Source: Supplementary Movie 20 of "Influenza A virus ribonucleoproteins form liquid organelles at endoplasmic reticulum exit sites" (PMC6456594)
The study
The authors image human cells infected with influenza A virus, live and fixed, to learn how the cytosolic spots (viral inclusions) containing viral ribonucleoproteins (vRNPs: viral RNA, nucleoprotein NP and polymerase) form, what physical properties they have, and where in the cell they lie.

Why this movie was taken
It belongs to a set testing different markers of endoplasmic reticulum (ER) domains against the viral inclusions. A549 cells (human lung epithelial line) were co-transfected with mCherry-NP (red, viral nucleoprotein) and GFP-Sec16 (green, a component of ER exit sites, where cargo leaves the ER for the Golgi), infected with influenza A/Puerto Rico/8/34 (PR8) and filmed live at 16 h of infection. Mock-infected cells were the control. Single two-colour panel; the yellow box labelled 16h.1 marks a region enlarged in the paper's figure. The printed clock runs from 0 to about 3 min 4 s; 48 frames, so about 3.9 s apart if evenly spaced. Scale bar 7.5 µm.

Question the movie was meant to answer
How are the red NP spots and the green Sec16 spots positioned relative to each other over time, and how does each behave?

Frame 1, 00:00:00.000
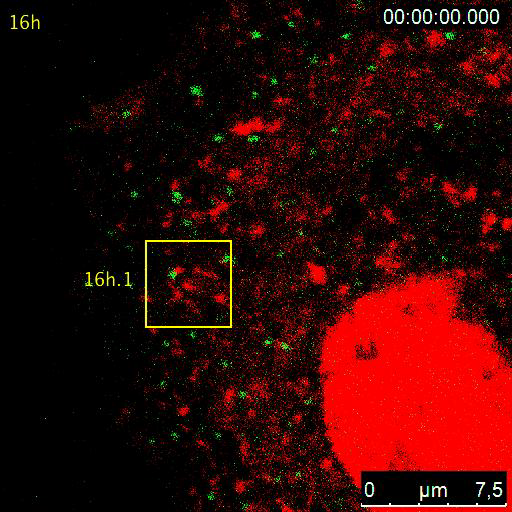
This infected lung epithelial cell is running two export routes at once. In the nucleus, viral polymerase copies the genome and NP coats the RNA, forming vRNPs. From other work, these exit to the cytosol, associate with Rab11 and gather into inclusions, where the eight segments are thought to come together before reaching the plasma membrane. Meanwhile Sec16 organises ER exit sites, where COPII coats package cargo for the Golgi, including the viral glycoproteins. The movie asks whether inclusions form or remain beside these sites, and whether the two move together.

At 16 h the infection is late. NP fills the nucleus to saturation, apart from a few small dark patches that may be nucleolar, so nuclear differences cannot be read. mCherry-NP also reports free NP, which probably contributes to the cytosolic haze. Within that haze NP is concentrated in irregular inclusions, mostly below or near 1 µm, with one elongated cluster of over 2 µm. Sec16 marks smaller, separate puncta, about 0.5 µm, scattered through the cytoplasm out toward the cell edge. Several abut NP inclusions, as in the boxed region and beside the elongated cluster, but overlap is scarce and many puncta stand alone. One frame cannot separate attachment from chance crowding.

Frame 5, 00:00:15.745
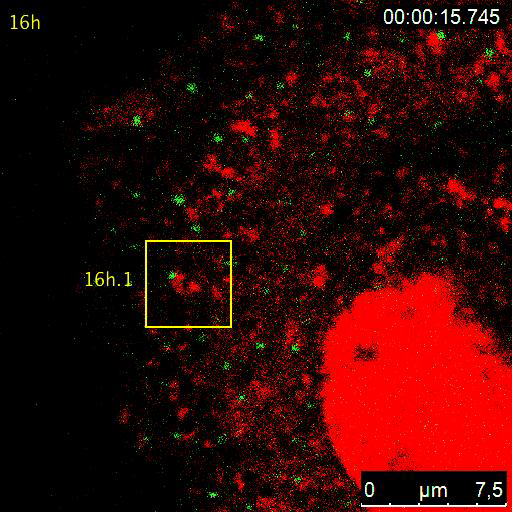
Over these 16 s the viral inclusions remodel continually while the ER exit sites largely hold their places. The elongated NP cluster over 2 µm long breaks up within about 4 s, leaving a body about 1.4 µm long and a separate piece centred roughly 1.6 µm from it; the body lengthens again at 8 s and is compact by 12 s. Above the nucleus, a two-lobed inclusion joins into a V, then its outer lobe fades and one elongated body remains. Such quick shape changes argue against a rigid aggregate. They suggest a loose, deformable assembly exchanging material, although motor-driven Rab11 vesicles carrying vRNPs, or movement out of the optical section, could produce some of them.

Most traceable Sec16 puncta shift only about 0.5 µm or less, as expected for sites anchored in the ER. In the boxed region, one punctum stays put while the NP beside it rearranges from scattered spots into fewer patches, one still touching it. Contact thus outlasts rearrangement here. A site in the lower cytoplasm does the opposite: an NP patch lies beside it until about 12 s and has loosened into diffuse signal at 16 s, with the Sec16 unmoved. Many other Sec16 sites remain without NP partners.

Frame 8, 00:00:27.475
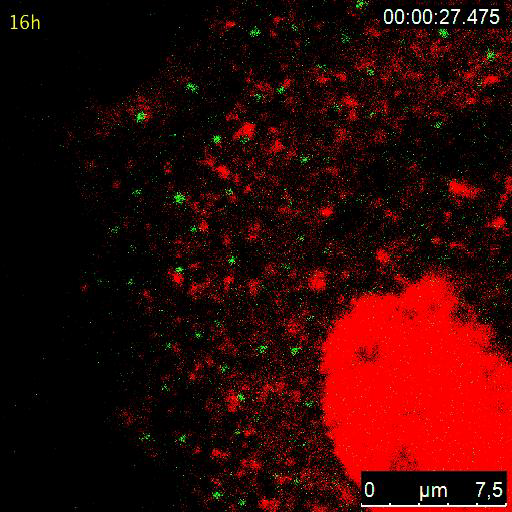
The ER exit sites act as fairly fixed points, while viral inclusions gather beside some of them and leave others. In the lower cytoplasm, the Sec16 punctum that had just lost its NP patch, and had only diffuse NP around it at 16 s, regains a compact one within about 4 s. The new patch, about 0.8 µm across, then stays against the same side of the site for the next 8 s. Near the top of the cell the reverse happens: a bright inclusion touching a Sec16 punctum shrinks and is gone within 12 s, while the Sec16 signal remains. Contact is therefore reversible, and a site does not need an inclusion to persist. NP could be arriving, condensing locally or entering the optical section.

The pair in the formerly boxed region stays together as Sec16 shifts about 0.5 µm and its NP becomes compact, while a neighbouring NP patch disperses. Near the nucleus, two elongated or lobed inclusions become rounder, one after stretching sideways. This fits a deformable, liquid-like material, but does not prove it.

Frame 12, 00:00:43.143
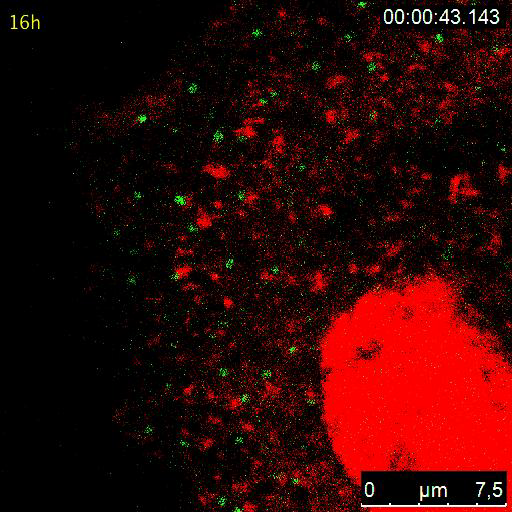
Inclusions keep exchanging or reshaping their NP while some stay docked beside ER exit sites that barely move. The clearest case lies toward the cell edge: a small NP spot next to a Sec16 punctum grows into a body roughly 1 µm across within about 8-12 s, while the site shifts little. NP could be arriving on Rab11 vesicles, fusing in from smaller inclusions, or entering the optical section.

Higher in the cytoplasm, an inclusion touching a dim Sec16 punctum opens into separate lobes, recompacts, then spreads into streaks, yet keeps contact throughout. The association therefore does not depend on a fixed inclusion shape, which fits loose, renewable tethering or simple confinement near the ER.

Exit-site contact is not needed for remodelling: an oblique inclusion without obvious Sec16 contact shortens into an oval, and one near the nucleus becomes arch-shaped. That opening, and the fading of another nearby, show that the earlier rounding is not a one-way relaxation. Several Sec16 sites still lack compact NP partners.

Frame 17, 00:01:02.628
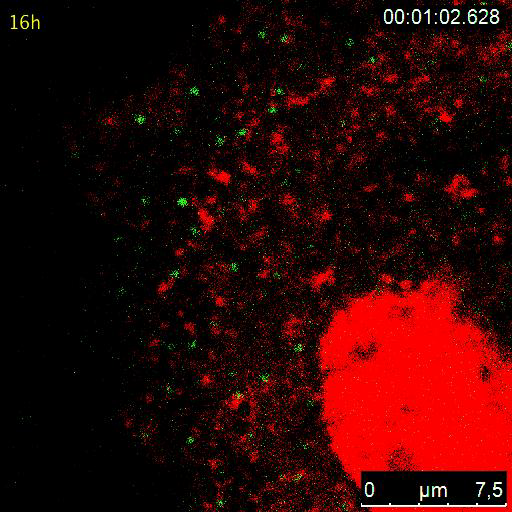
Contact between inclusions and ER exit sites is renewable but not permanent, and the inclusion is the partner that leaves. In the upper cytoplasm, the inclusion that had kept touching a dim Sec16 punctum thins into weak NP streaks within about 8-12 s. The Sec16 site remains and is now clearer, which limits the earlier idea that this pairing endures reshaping. In the lower cytoplasm, another pair stays together while its Sec16 shifts by only about 0.4 µm.

In the pair that was boxed at the start, NP stays on the nuclear side of its Sec16 punctum for most of the interval, then in the last 4 s that body is gone and one appears on the outer side, about 1.4 µm from where it was. Faint NP already lay on the outer side 4 s earlier, so replacement is at least as likely as sliding around the nearly fixed site. In the same step, a streak nearly 3 µm long appears in the upper cytoplasm, running from where a compact inclusion lay toward NP further in, probably stretching or Rab11-driven transport, or alignment of separate bodies.

Not all NP is so changeable: one inclusion above the nucleus stays compact without obvious Sec16 contact, and the arch persists, partly closing.

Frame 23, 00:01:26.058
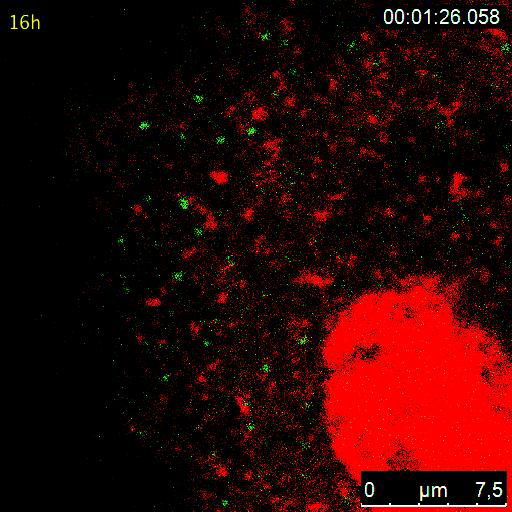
The NP inclusions keep changing partners and shape, while most ER exit sites shift only about 0.5 µm or less over these 23 s. In the formerly boxed pair, the NP on the outer side retreats in steps: its centre is about 0.9 µm from the site at first, 1.3 µm after 4 s and 2 µm after 8 s, and it then stays near 2 µm while the site moves only about 0.2 µm. This stepwise retreat, at 0.1-0.2 µm/s, looks like detachment, though dissolution and re-formation are not excluded. Tiny NP patches then come and go at the vacated site. The lower pair still touches, so association lifetimes vary.

Two upper exit sites probably merge. One moves about 1.3 µm toward the other over some 20 s, with NP beside it; at 1 min 22 s they are still separate, about 0.9 µm apart. Four seconds later a single Sec16 punctum lies between their former positions, about as bright as both together, which is hard to explain by one simply dimming.

The 3 µm streak is gone within 4 s, leaving a compact NP body at its far end and only faint NP where the first inclusion lay, as if material moved along it or the streak collapsed to one end. Near the nucleus, an inclusion without obvious Sec16 compacts, then stretches to about 2 µm, and the arch narrows abruptly in the last step. Deformation is thus reversible and probably involves active pulling as well as surface relaxation.

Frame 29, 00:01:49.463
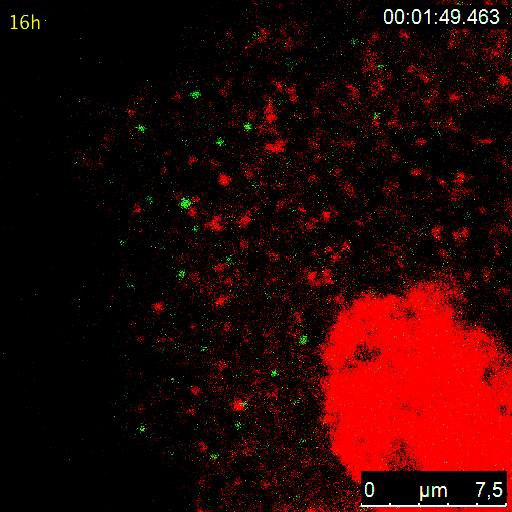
The viral inclusions keep dividing, bending and rounding while most traceable ER exit sites shift by about 0.5 µm or less. The inclusion just above the nucleus, stretched to about 2 µm, first folds into a compact V over roughly 8-12 s, then opens into two lobes that are almost separate at about 1 min 46 s. It does so without obvious Sec16 contact, so the force probably comes from elsewhere, perhaps Rab11 vesicles pulled along the cytoskeleton. Fission is not certain, because a bridge could lie out of focus.

The lower pair has now stayed in contact since about 20 s, even as its elongated NP body becomes compact. Beside the brightest Sec16 site, a loose NP trail now consists of a small patch still at the site and a larger body about 1.8 µm away, as though only part of the material is held. Toward the cell edge, the inclusion about 2 µm from its former Sec16 neighbour comes apart into two faint patches at about 1 min 34 s and has gathered again by 1 min 46 s into a compact body about 0.7 µm across, still without re-docking. Compaction therefore does not need the exit site, although a dip out of the optical section or a new body taking its place would look the same.

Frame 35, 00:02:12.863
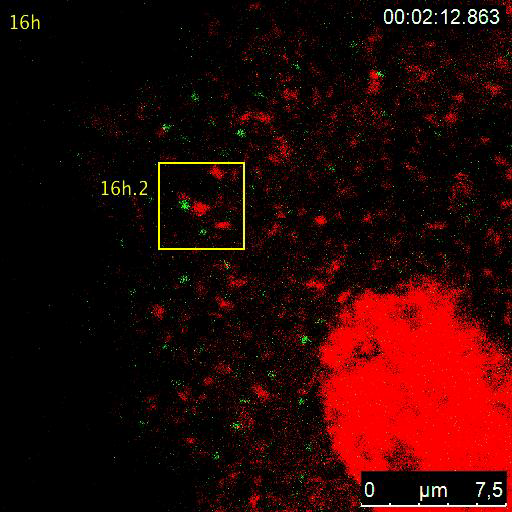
The brightest ER exit site acts as a near-stationary dock while NP regroups beside it. Its Sec16 moves only about 0.1 µm over 23 s. The neighbouring NP is a loose trail until about 1 min 57 s, then within 4 s forms a compact body against the site, which stretches obliquely and rounds up again by about 2 min 9 s. A second body nearby goes from curved to oval, and a third stays compact without contact. Material may have been recaptured from the trail or delivered afresh.

Not every site is anchored: toward the cell edge, one Sec16 punctum advances steadily about 1.3 µm inward, with only faint NP beside it, perhaps carried by ER movement. The long-lasting lower pair is no longer clearly in contact; the nearest compact NP lies about 1 µm from a dimmer Sec16.

Above the nucleus, the two lobes rejoin within 4-8 s, then spread again, so the earlier near-separation was not lasting fission.

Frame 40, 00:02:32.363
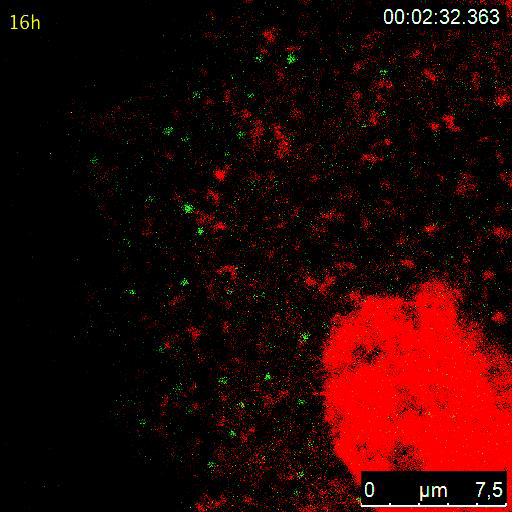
NP, not the ER exit site, accounts for most of the change at the brightest Sec16 punctum, the centre of the second region the authors box. The compact NP body beside it stretches obliquely to about 1.7 µm by 2 min 17 s. Four seconds later a compact body lies at the far end, about 1.5 µm from the site, and a smaller, looser remainder lies about 0.7 µm from it, as if the inclusion had divided and left part behind. The remainder grows denser by about 2 min 28 s and again reaches toward the site, which shifts only about 0.3 µm, while the distant body persists. The two pieces may also be separate bodies that condensed afresh. Even a stable site therefore seems to hold NP only weakly, or merely to sit in its path.

In the upper cytoplasm, NP touching another Sec16 punctum also thins within about 8 s, leaving the site in place.

Two inclusions nearby stay recognisable without clear Sec16 contact, so docking is not needed for persistence. Above the nucleus, separate NP lobes become an oblique chain, then regroup into a V, consistent with reversible deformation or clustering. One Sec16 punctum near the top brightens late, through recruitment or better focus.

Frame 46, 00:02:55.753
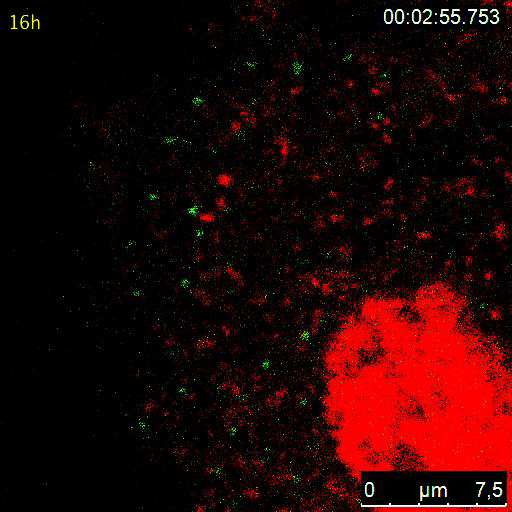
The brightest ER exit site recovers a compact NP neighbour, so its earlier loss of close contact was not final. NP gathers against it by about 2 min 36 s and stays in touch or within about 0.4 µm until 2 min 56 s, while the site shifts about 0.25 µm. Repeated return fits weak, renewable tethering or a shared ER neighbourhood, though repeated passage through a crowded region is not excluded. Beside the nucleus, a Sec16 site moves less than 0.1 µm without a compact NP partner, so its stability needs no inclusion.

The most abrupt change is at the site boxed at the start. A compact inclusion about 1 µm from it turns within 4 s, at about 2 min 52 s, into an oblique streak over 2 µm long, in line with a second piece so that the row spans about 3.4 µm. It passes roughly 0.5 µm from the Sec16 punctum, which hardly moves, and 4 s later is in fragments. Pulling of Rab11-bound material along the cytoskeleton, or brief alignment of several bodies, could do this.

In the upper cytoplasm, several Sec16 puncta and one compact inclusion shift together by roughly 0.3-0.5 µm toward the nucleus, while lower sites mostly do not. This suggests regional ER or cytoplasmic movement, so co-movement alone is not evidence of attachment.

Above the nucleus, inclusions briefly encircle a gap about 0.6 µm wide, then separate and thin. Another, without lasting Sec16 contact, rounds over about 16-20 s, then elongates again.

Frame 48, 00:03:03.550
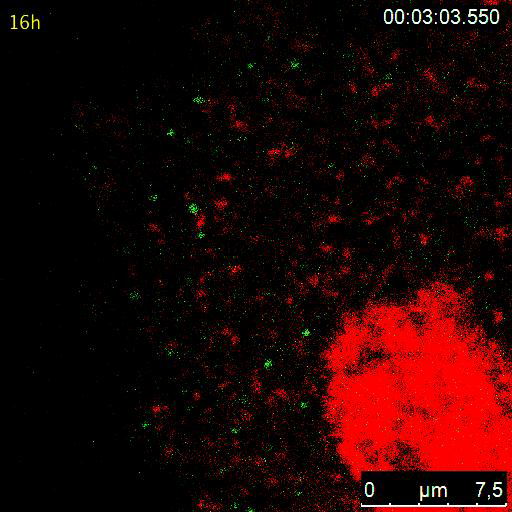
One inclusion changes shape without leaving its ER exit site. Beside the brightest Sec16 punctum, which moves only about 0.1 µm, the NP body shifts about 0.4 µm over 8 s. It turns from lying sideways to lengthwise, filling the roughly 1.4 µm gap between that site and a smaller Sec16 punctum. It may touch both, so the local ER could confine or loosely hold it, though crowding remains possible. A neighbouring inclusion flattens without contact, and a higher one compacts, then spreads into two lobes across its former long axis.

Two Sec16 puncta in the lower and middle cytoplasm fade almost to background, by loss of Sec16 or of focus, while the pair beside the nucleus stays within about 0.15 µm.

Over three minutes, the inclusions prove deformable and mobile, often next to fairly fixed exit sites but rarely overlapping them. Contact is reversible and not required for inclusions to persist. A few sites keep NP beside them for most of the time they are visible, but across all sites NP is only slightly more frequent at exit sites than 1-3 µm away, so a general preference is not established in this cell.

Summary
This infected cell keeps punctate ER exit sites while viral RNPs, probably with Rab11 membranes as known from other work, gather into inclusions in the same cytoplasm. At 0 s, Sec16 puncta lie beside some NP inclusions and apart from others. Within about 4 s the largest NP cluster breaks up, and for three minutes inclusions stretch, fold, split into lobes and round up. The body above the nucleus stays in nearly the same place while going from compact (43 s) to stretched (1 min 26 s) to V-shaped (2 min 32 s). Twice, compact NP becomes a streak or row about 3 µm long (1 min 3 s, 2 min 52 s) that lasts about 4 s.

Contacts form and end. Most NP draws off from the brightest Sec16 site by about 2 min 21 s, is compact against it again by 2 min 36 s, and lies between that site and a smaller one at 3 min 4 s. A lower pair keeps contact from about 20 s to 2 min 5 s, then loses it within 4 s. Sec16 sites usually move 0.5 µm or less over about 20 s (median 0.2 µm), and two probably merge at 1 min 26 s. Cytoplasmic NP signal falls smoothly to about a third, probably mainly through bleaching, so late fading cannot be read simply as dissolution.

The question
The movie answers it partly. NP inclusions and Sec16 sites are separate structures that often abut but rarely overlap. The frames at 0 s, 43 s and 3 min 4 s show close pairs; 1 min 26 s and 2 min 32 s show both inclusions and exit sites without partners. Inclusions change shape and exchange neighbours within seconds, whereas exit sites stay compact and move slowly.

Contact is dynamic and not needed for either to persist. Compact NP lies within about 0.6 µm in 29% of Sec16 observations, against 25% at points 1.3-2.5 µm away; over 73 tracked sites this difference is not distinguishable from zero (95% interval -1 to +11 percentage points). Individual sites can stand out: the lower one has NP beside it in 95% of observations during the first half. So this movie supports close, changing neighbours but does not by itself show a general preference. Other work reports inclusions developing near exit sites, with ATG9A moving Rab11 endosomes from microtubules to that region (PMC10695400). Whether there is a tether remains open.

In the companion mock cell, NP stays in the nucleus without cytosolic inclusions, so the inclusions depend on infection. Exit sites there move equally little over 20 s (median 0.2 µm). Each condition is one optical section of one or a few cells. Liquid-like behaviour is supported, not proven.

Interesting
1. Some inclusions remodel in place. The one above the nucleus, and a compact one in the upper cytoplasm from 43 s on, stay within about 0.5 µm without lasting Sec16 contact. Another anchor, perhaps general ER or Rab11 membrane, may hold them. Moderately sure; test with ER and Rab11 markers and tracking in 3D.

2. Exit sites drift over minutes. The brightest moves about 1.1 µm inward over the movie, and a peripheral one about 2.5 µm. Over two minutes the median displacement is 0.67 µm here and 0.47 µm in the mock cell, although over 20 s the two match. The ER or cell margin may be retracting, through infection or phototoxicity. Fairly sure of the drift, unsure of the cause; compare more cells, with a plasma-membrane marker and lower light.

3. Nuclear NP falls below saturation, with dark patches spreading by 3 min 4 s. The steady fall in cytoplasm and nucleus together makes bleaching likelier than rapid vRNP export, though the patches may reveal nucleolar or chromatin exclusion. Low confidence in a biological cause; test with unsaturated imaging, bleaching controls, nucleolar markers and export inhibition.

